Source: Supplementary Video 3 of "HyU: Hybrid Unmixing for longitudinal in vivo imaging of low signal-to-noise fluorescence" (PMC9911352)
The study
The authors develop a computational method (HyU) for separating overlapping fluorescent labels and autofluorescence in spectral images, and test it mainly in live zebrafish embryos.

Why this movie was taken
It applies the method to a volumetric timelapse of the tail region of a live embryo carrying four transgenes. All panels are HyU-processed. Top row, single-photon excitation (488/561 nm): left, clathrin-citrine (green) and Lifeact-mRuby, actin (cyan); right, lyn-tdTomato, membrane (yellow) and fli1:mKO2, pan-endothelial cells (magenta). Bottom row, two-photon excitation (740 nm): left, free NADH (yellow) and bound NADH (red); middle, retinol (magenta) and retinoic acid (cyan); right, fli1:mKO2 (labelled green, but pale pink in the last frame) and remaining autofluorescence (blue). The movie includes 3D and 2D renderings. Six time points were taken 25 min apart, over 125 min; the printed clock reads 0 min in both first and last frames, so it apparently restarts. Scale bars 80 µm in the first frame, 100 µm in the last.

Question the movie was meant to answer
Where does each label or intrinsic signal appear in the tail, how far do the paired signals overlap, and does anything change over time?

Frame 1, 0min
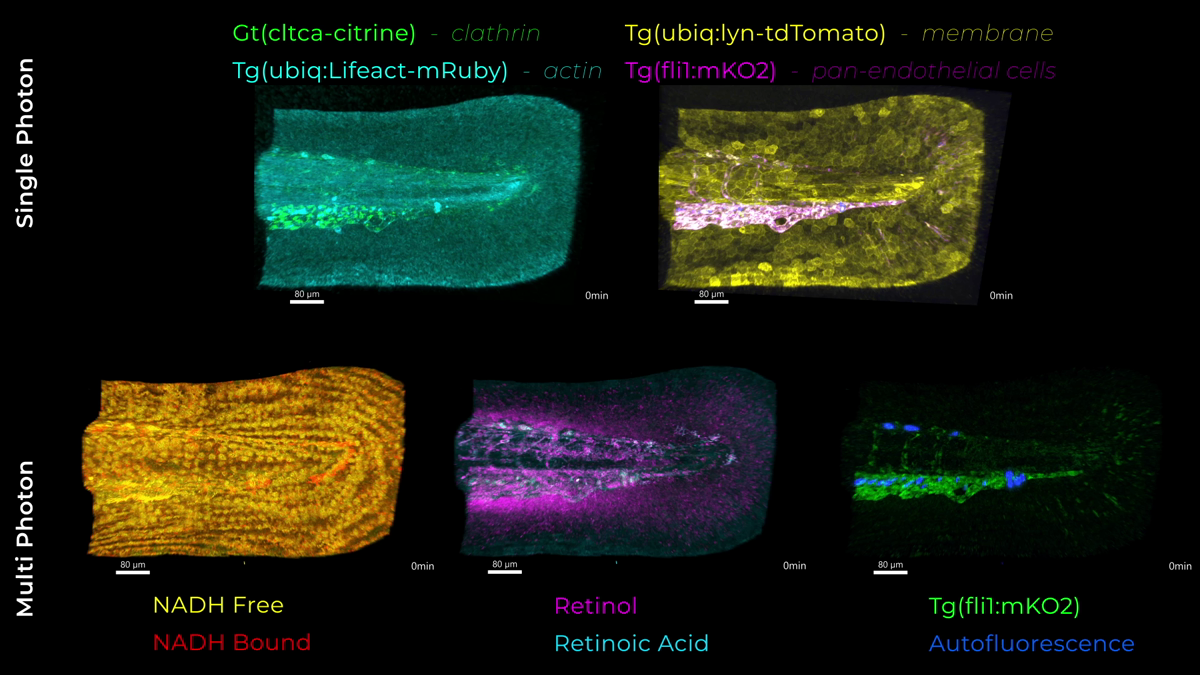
This is the tail of a live zebrafish embryo: a muscular trunk around the notochord, tapering into a thin fin fold of epidermis over sparse mesenchyme. Blood normally runs back through the caudal artery and returns through the ventral caudal vein plexus, while intersegmental vessels climb between the somites. The experiment asks how cell structure and metabolism map onto these tissues over two hours.

The vessels are already laid out: fli1:mKO2 marks a dense, looped ventral plexus and thin intersegmental branches. Fainter streaks in the fin fold are probably mesenchymal cells, which also express fli1 in other studies. Clathrin-citrine is strongest in the plexus, fitting the known scavenging endocytosis of venous endothelium. Lifeact and lyn-tdTomato are widespread, the latter outlining polygonal skin cells.

Free NADH dominates the skin, whereas bound NADH is enriched along the axis and at its tip, perhaps reflecting more oxidative metabolism. The repeating bands may come partly from optical sectioning of curved skin. Retinol fills the plexus region and nearby fin fold; retinoic acid signal, its active derivative, overlaps it in pale patches along the axial borders. Discrete autofluorescent clusters dorsally and ventrally are probably pigment cells. One time point cannot yet show change.

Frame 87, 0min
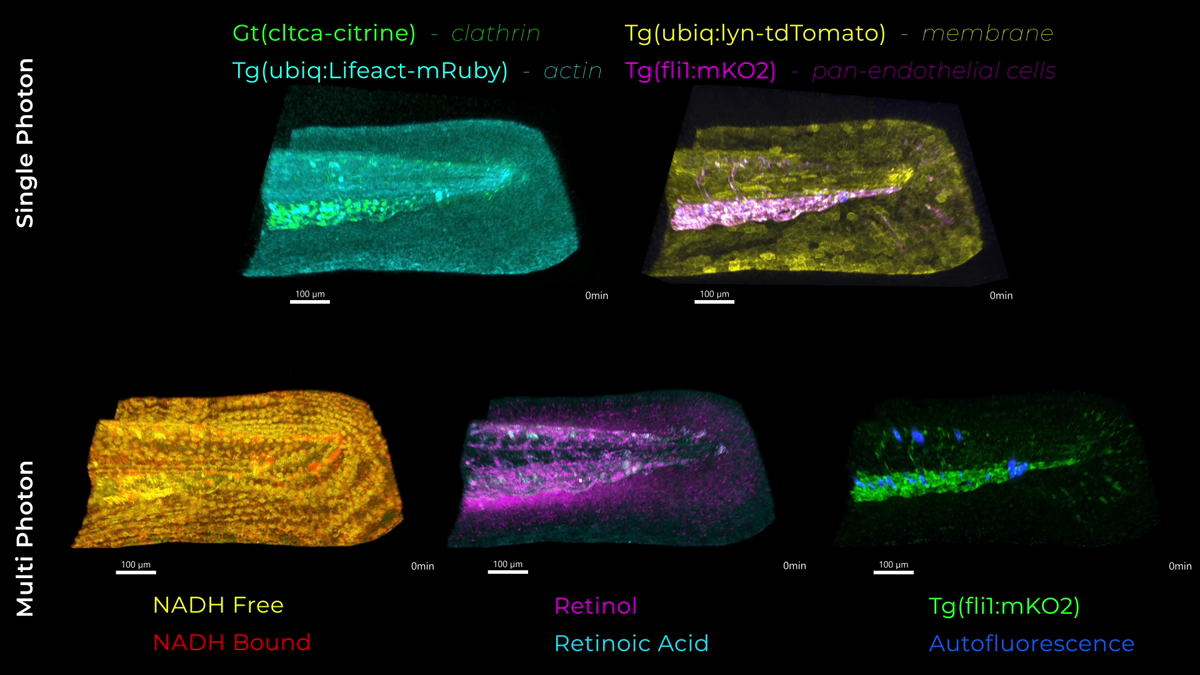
The tail has not changed here: the clock still reads 0 min and the specimen is only being tilted, so shifts in outline and overlap are not growth, vessel remodelling or metabolic change. The oblique view does show how the tissues are layered. The muscular trunk stands as a thick ridge above the thin fin fold, and the fli1:mKO2 plexus, with its clathrin-citrine mesh, fills the ridge's ventral part. The gaps between plexus loops close up only because they are foreshortened.

NADH bands run across the fin fold and over the trunk like contour lines, which strengthens the earlier suggestion that they come from coarse optical sectioning of the skin, not from metabolic stripes. Bound NADH stays concentrated at the axial tip, so that enrichment looks tied to the tissue there. The dorsal autofluorescent clusters stretch along the depth direction, perhaps because pigment cells lie at several levels, though axial blur would also elongate them. Retinol remains strongest beside the plexus.

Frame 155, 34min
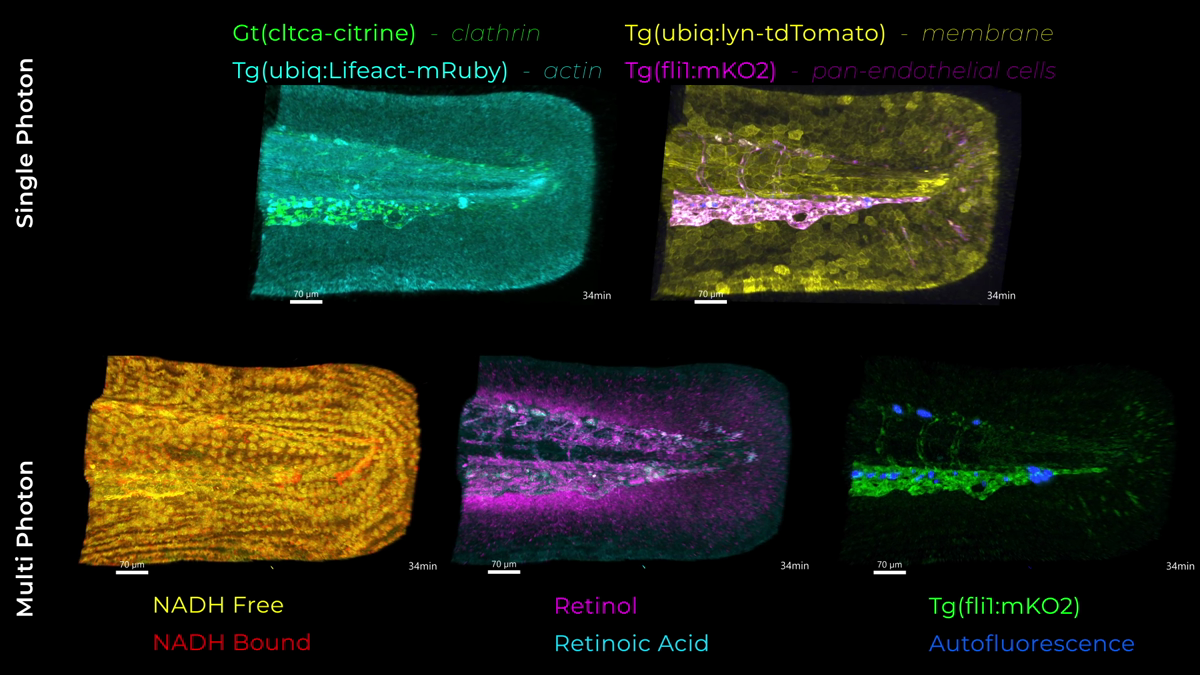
The tail tissue is holding its architecture because everything from 0 to 34 min is one acquired volume: the view tilts back toward the side, and as the clock runs the vessels, skin and pigment-like clusters repeat with only a slow turn of the rendering. This interval therefore cannot test stability between time points.

Endothelial fli1:mKO2 now shows open plexus loops, including a rounded ventral one, and intersegmental vessels; these reappear with the view, not by sprouting. The dorsal autofluorescent clusters are compact again, so their earlier stretch lay along depth.

NADH bands resolve into rows of cell-sized spots, probably epidermal cells. This fits the contour-line reading: cells supply the spots, and optical planes cutting sloping skin line them up in rows. Bound NADH keeps its hooked strip at the axial tip, as it must within one volume. Retinol flanks the trunk dorsally as well as ventrally, leaving a darker core, probably notochord and muscle, with thin rungs crossing it.

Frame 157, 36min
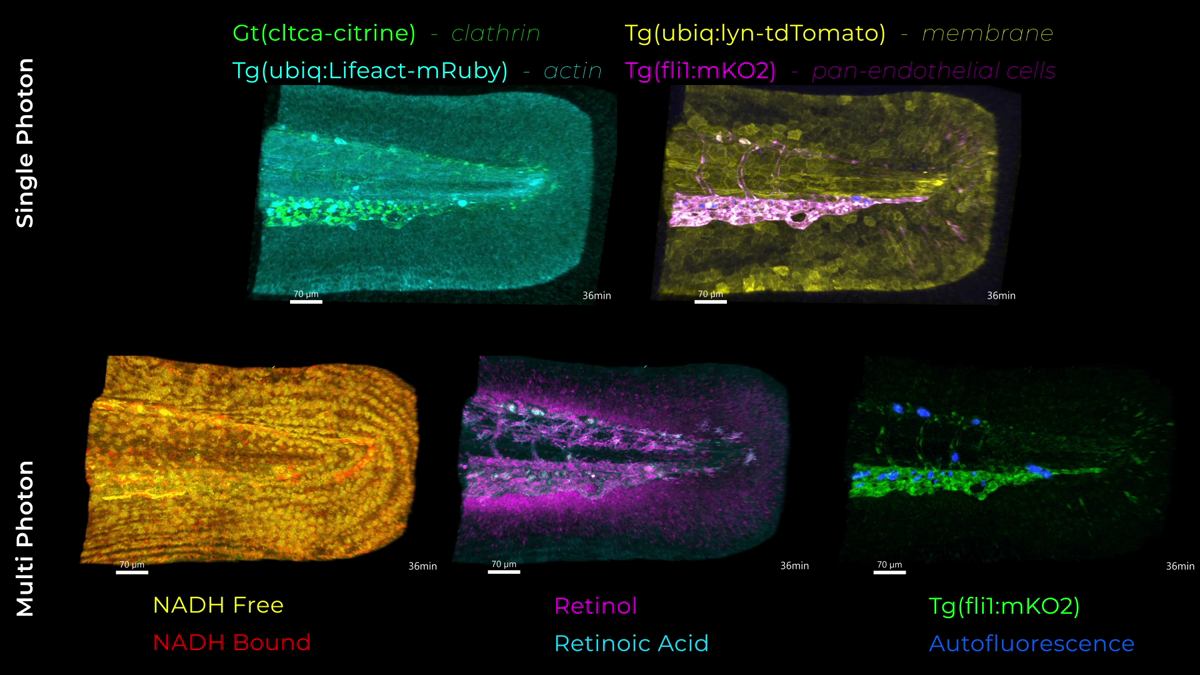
The tail keeps its anatomy, but pigment-like cells, skin membrane signal and NADH balance all differ in one step. The clock advances only 2 min, so the display has probably moved to a volume acquired 25 min later; nothing here was sudden. The large autofluorescent patch near the plexus's tapering end becomes smaller and elongated, and a separate spot appears beside an intersegmental vessel just above the plexus. Pigment cells or other autofluorescent cells can reshape and migrate, but the spot may instead have entered the imaged depth.

The lyn-tdTomato signal falls by about 10–20% in trunk and fin alike, while fli1:mKO2 in the plexus hardly changes. So even a loss suggests bleaching of tdTomato more than lost skin cells or a depth shift alone. Displayed free NADH falls about 4% and bound NADH rises about 6%, a small shift that one step cannot interpret. The NADH rows also regroup, probably because optical planes cut the skin differently. The bound-NADH hook and open plexus loop hold their positions. Retinol and retinoic acid trace finer strands across the trunk, apparently along intersegmental vessels.

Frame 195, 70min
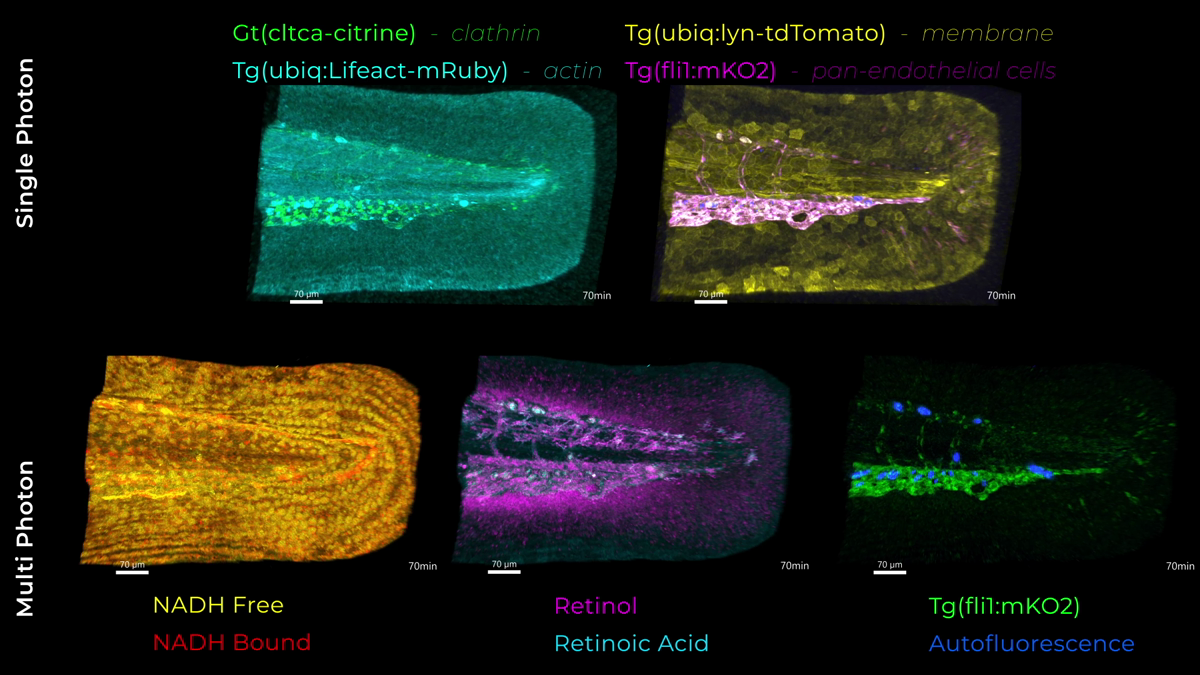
The tail shows no biological change from 36 to 70 min because one acquired volume is held while its clock runs and the rendering turns slowly. The rounded gap in the fli1:mKO2 plexus, the intersegmental vessels and the clathrin-citrine mesh therefore repeat without adding evidence for vessel stability or continued endocytosis.

The autofluorescent spot beside the intersegmental vessel and the elongated distal patch also repeat, so whether they are settled or mobile cells remains open.

The slow turn shifts the upper fin fold by several micrometres while tissue near the fixed edge stays put, which explains why fli1-positive streaks and NADH spots look slightly clearer. Neither lyn-tdTomato nor free and bound NADH changes balance within this interval, so the differences at 36 min belong to the step between volumes.

Bound NADH keeps its hook at the axial tip and retinol-rich strands cross the trunk. Their alignment with fli1-positive vessels suggests real vessel-associated signal.

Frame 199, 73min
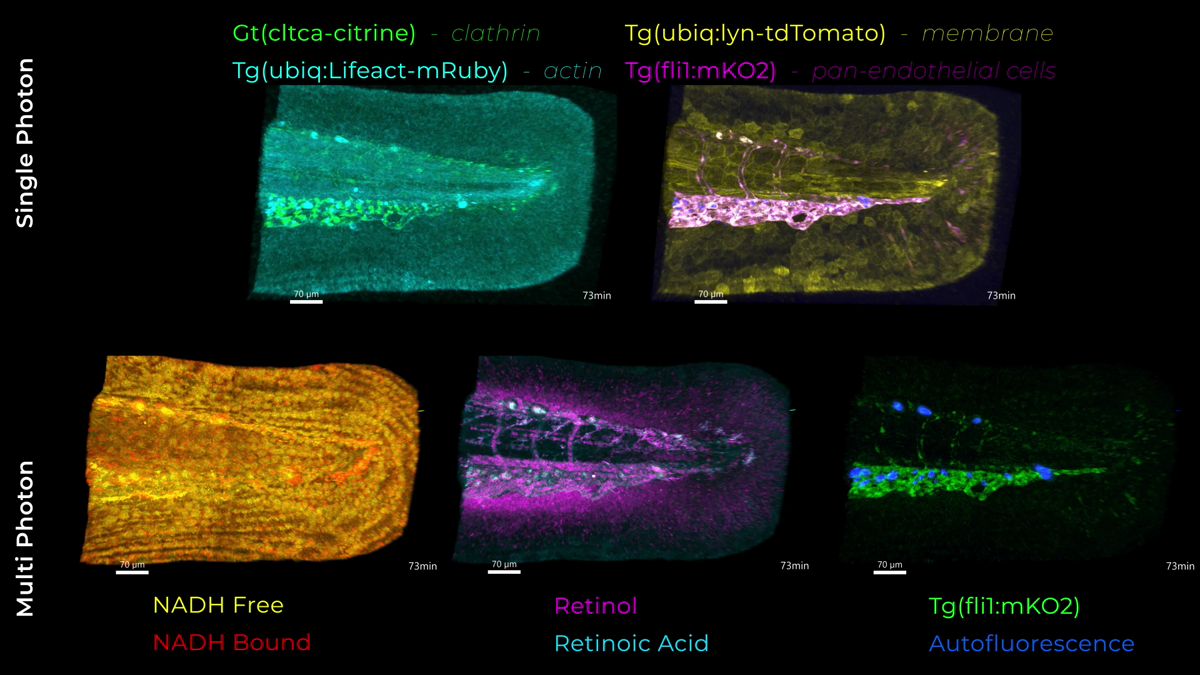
The tail keeps its vessel plan as the display steps to the next volume, while pigment-like cells and NADH balance change again. The autofluorescent spot beside the intersegmental vessel is gone, and the distal patch has become more compact and angular. An autofluorescent cell could have crawled away or pulled in its processes, though the spot may simply have left the imaged depth.

Depth sampling does shift somewhat: retinol now traces cleaner, complete rungs across the trunk, without new fli1:mKO2 branches, and NADH spots over the trunk become less distinct. Clathrin-citrine shows more mesh and fewer puncta in the plexus, which could reflect a different endothelial level as easily as altered trafficking.

The NADH shift continues in the same direction, with displayed free NADH down about 3% and bound NADH up about 9%, in trunk and fin together. In cultured cells, more oxidative metabolism and peroxide stress both lower the free-to-bound ratio [PMC3489895], but gradual change in the unmixing could look alike. The lyn-tdTomato skin signal drops by roughly another 12% while plexus mKO2 holds, as bleaching would predict. The bound-NADH hook keeps its place.

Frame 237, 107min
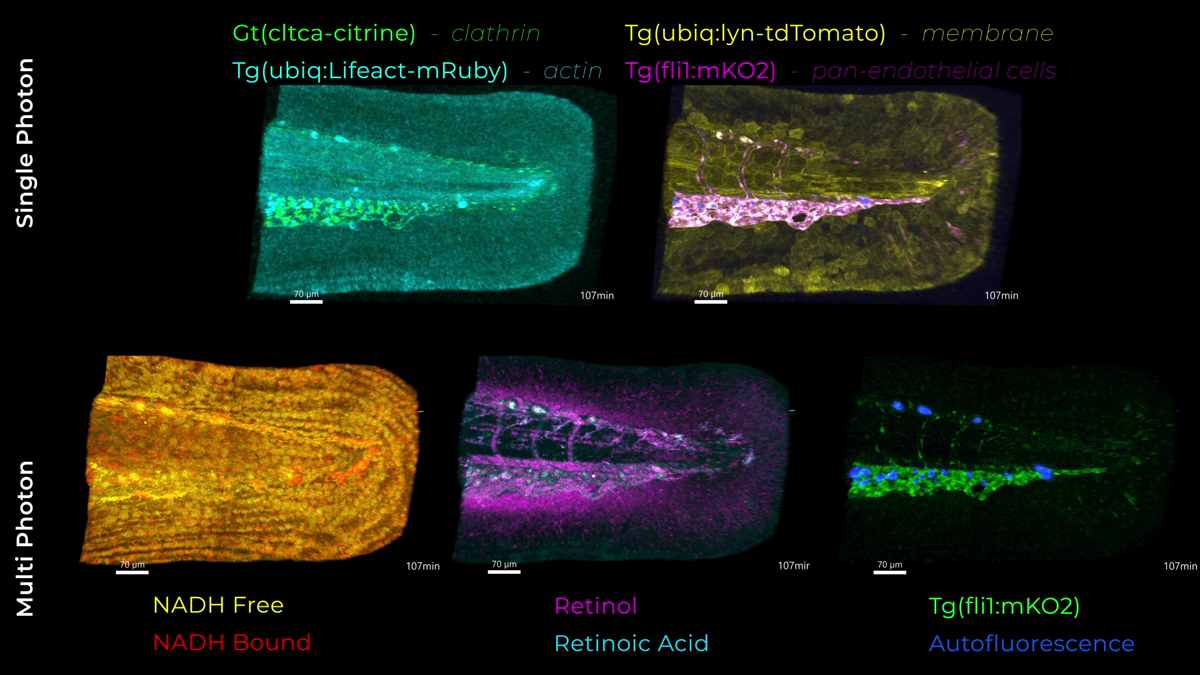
The tail shows no resolvable change from 73 to 107 min. The plexus loop, intersegmental vessels, retinol rungs, bound-NADH hook and angular distal patch all stay put, and the autofluorescent spot that vanished does not return. Even fine clathrin-citrine puncta and NADH grain repeat, although clathrin structures elsewhere turn over within seconds to minutes. The movie is therefore holding one acquired volume while its clock runs, so this sameness is no evidence of tissue stability; the steps between volumes are more informative.

The held view does test overlap. The dorsal pigment-like cells that mark the autofluorescence channel sit where the pale retinol and retinoic acid patches lie, and matching bright spots appear with Lifeact, fli1:mKO2 and free NADH. One broadly fluorescent pigment probably leaks into several unmixed signals, so those dorsal patches need not be sites of retinoic acid production. The retinol rungs, which lack such clusters, are more likely to be genuine vessel-associated signal.

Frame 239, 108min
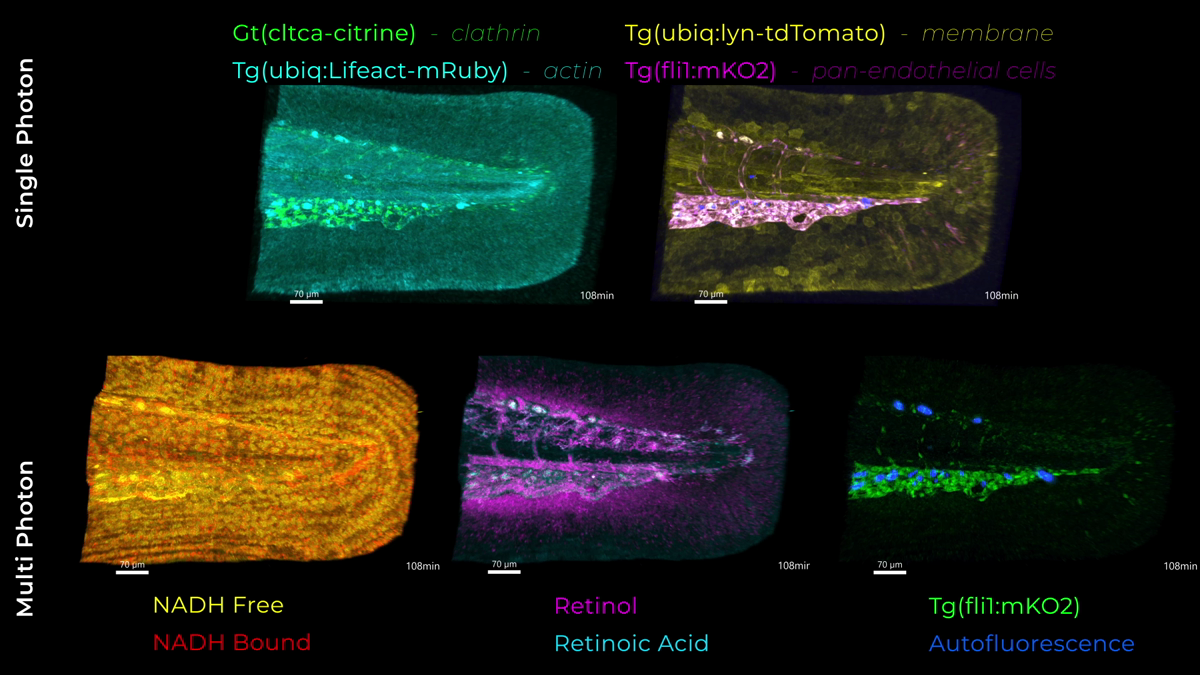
The tail's vessel plan persists across what is probably the next 25-min volume, while signals at different depths come and go. Under two-photon excitation the fli1:mKO2 intersegmental vessels break into faint fragments, yet single-photon excitation still shows them crossing the trunk. The sampled plane has therefore probably shifted; the vessels have not regressed.

The retinol rungs shorten with them, and a fine mesh of retinol and retinoic acid signal fills the dorsal trunk. This is too abrupt to read as new synthesis, and could be another tissue layer or fibre borders coming into view. Cell-sized NADH spots sharpen over the trunk, consistent with a more superficial level. Free NADH drops slightly and bound NADH rises about 8%, the third step in the same direction across trunk and fin, while lyn-tdTomato dims by about 12% again.

The distal autofluorescent patch changes from angular to oval. A small autofluorescent spot now lies halfway up the neighbouring intersegmental vessel, toward the head and roughly 50 µm from the spot seen at 36–71 min. It is clear under single-photon but faint under two-photon excitation. A mobile cell could have travelled between scans, but this may equally be a different cell.

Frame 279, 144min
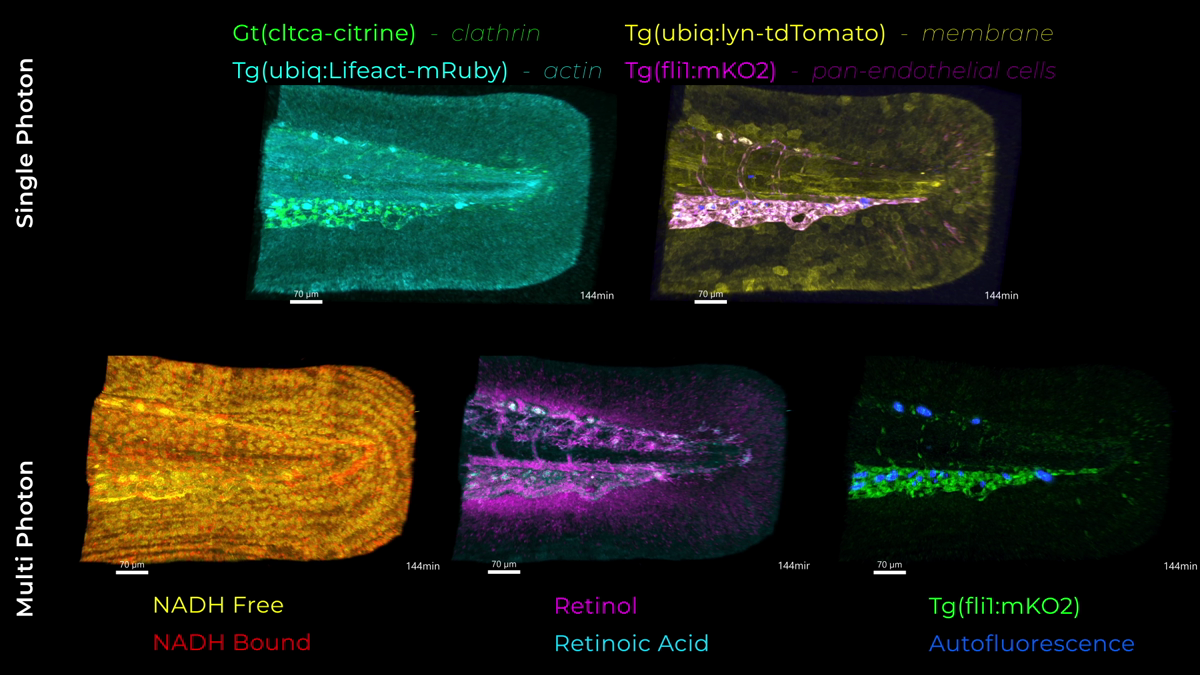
The tail shows no resolvable biological change from 108 to 144 min: plexus loop, intersegmental vessels, retinol rungs and bound-NADH hook all repeat, as do clathrin-citrine puncta and NADH spots. One acquired volume is being held again while the rendering turns slowly, so this is not a measure of stability. Tissue changes have come in steps about 36 clock minutes apart, and 144 min exceeds the stated 125, so the clock does not give true sampling times.

The balance of free and bound NADH also stays level while the volume is held. Its drift therefore belongs to the steps between acquired volumes, not to the turning view.

The held view does refine overlap. The compact Lifeact-bright bodies in the plexus, including the distal one, match autofluorescent patches, while clathrin-citrine fills the endothelial mesh around them. These bodies are therefore probably pigment cells, not actin-rich endothelium. The single-photon spot beside the intersegmental vessel also has a Lifeact counterpart, which favours a pigment-like cell over noise but cannot show whether it moves.

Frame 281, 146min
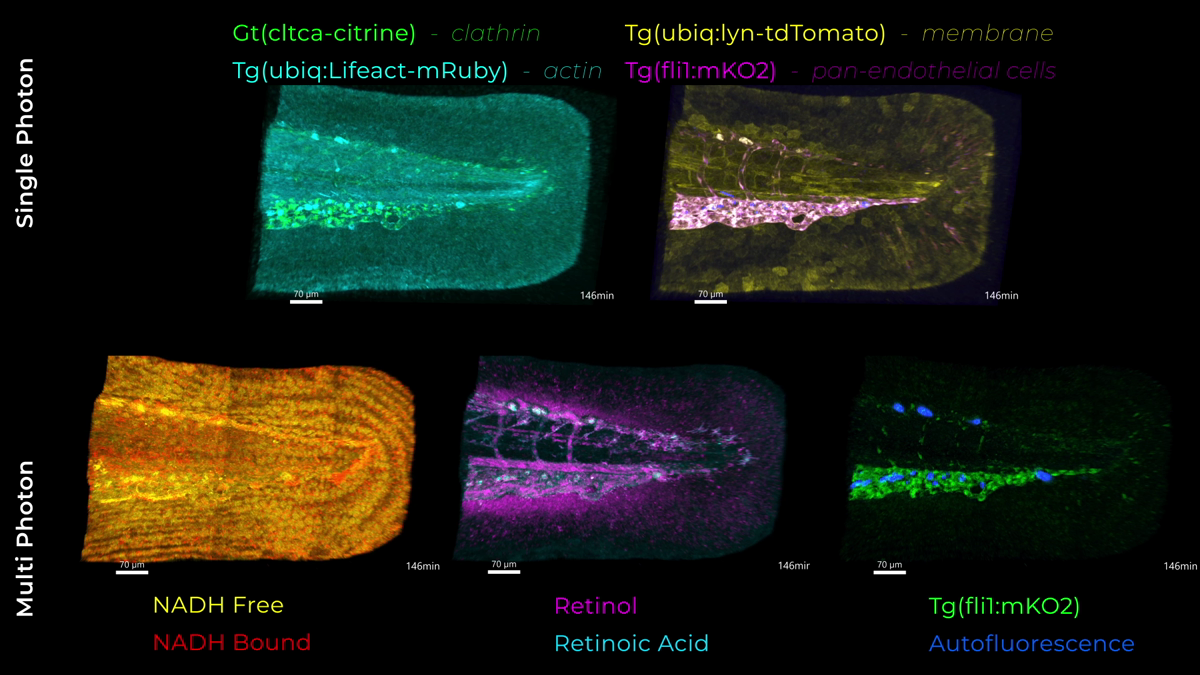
The tail keeps its vessel plan as the display steps to what is probably the next acquired volume. The retinol and retinoic acid mesh in the dorsal trunk largely clears, and retinol again traces complete rungs up to the dorsal border, joining a band along the plexus's dorsal edge where the caudal artery should run. This reversal supports a shift in sampled depth: vessels persisted while another layer moved out of view, so the mesh was not newly made retinoid. A thin lengthwise retinol line across the rungs may follow a boundary between muscle blocks.

The mid-trunk autofluorescent spot disappears, and an elongated autofluorescent body appears at the dorsal edge of the plexus between intersegmental vessels. A crawling cell would fit, but identity across volumes is unproven. The distal patch shrinks under single-photon excitation while staying oval under two-photon, so its outline alone need not mean a pigment cell retracted its processes.

Free NADH falls again, most in the proximal trunk (about 13%), where bound NADH rises about 10%. Fin skin shifts less, so part of the local change may come from the sampled layer. Clathrin-citrine and Lifeact still ring the open plexus loop.

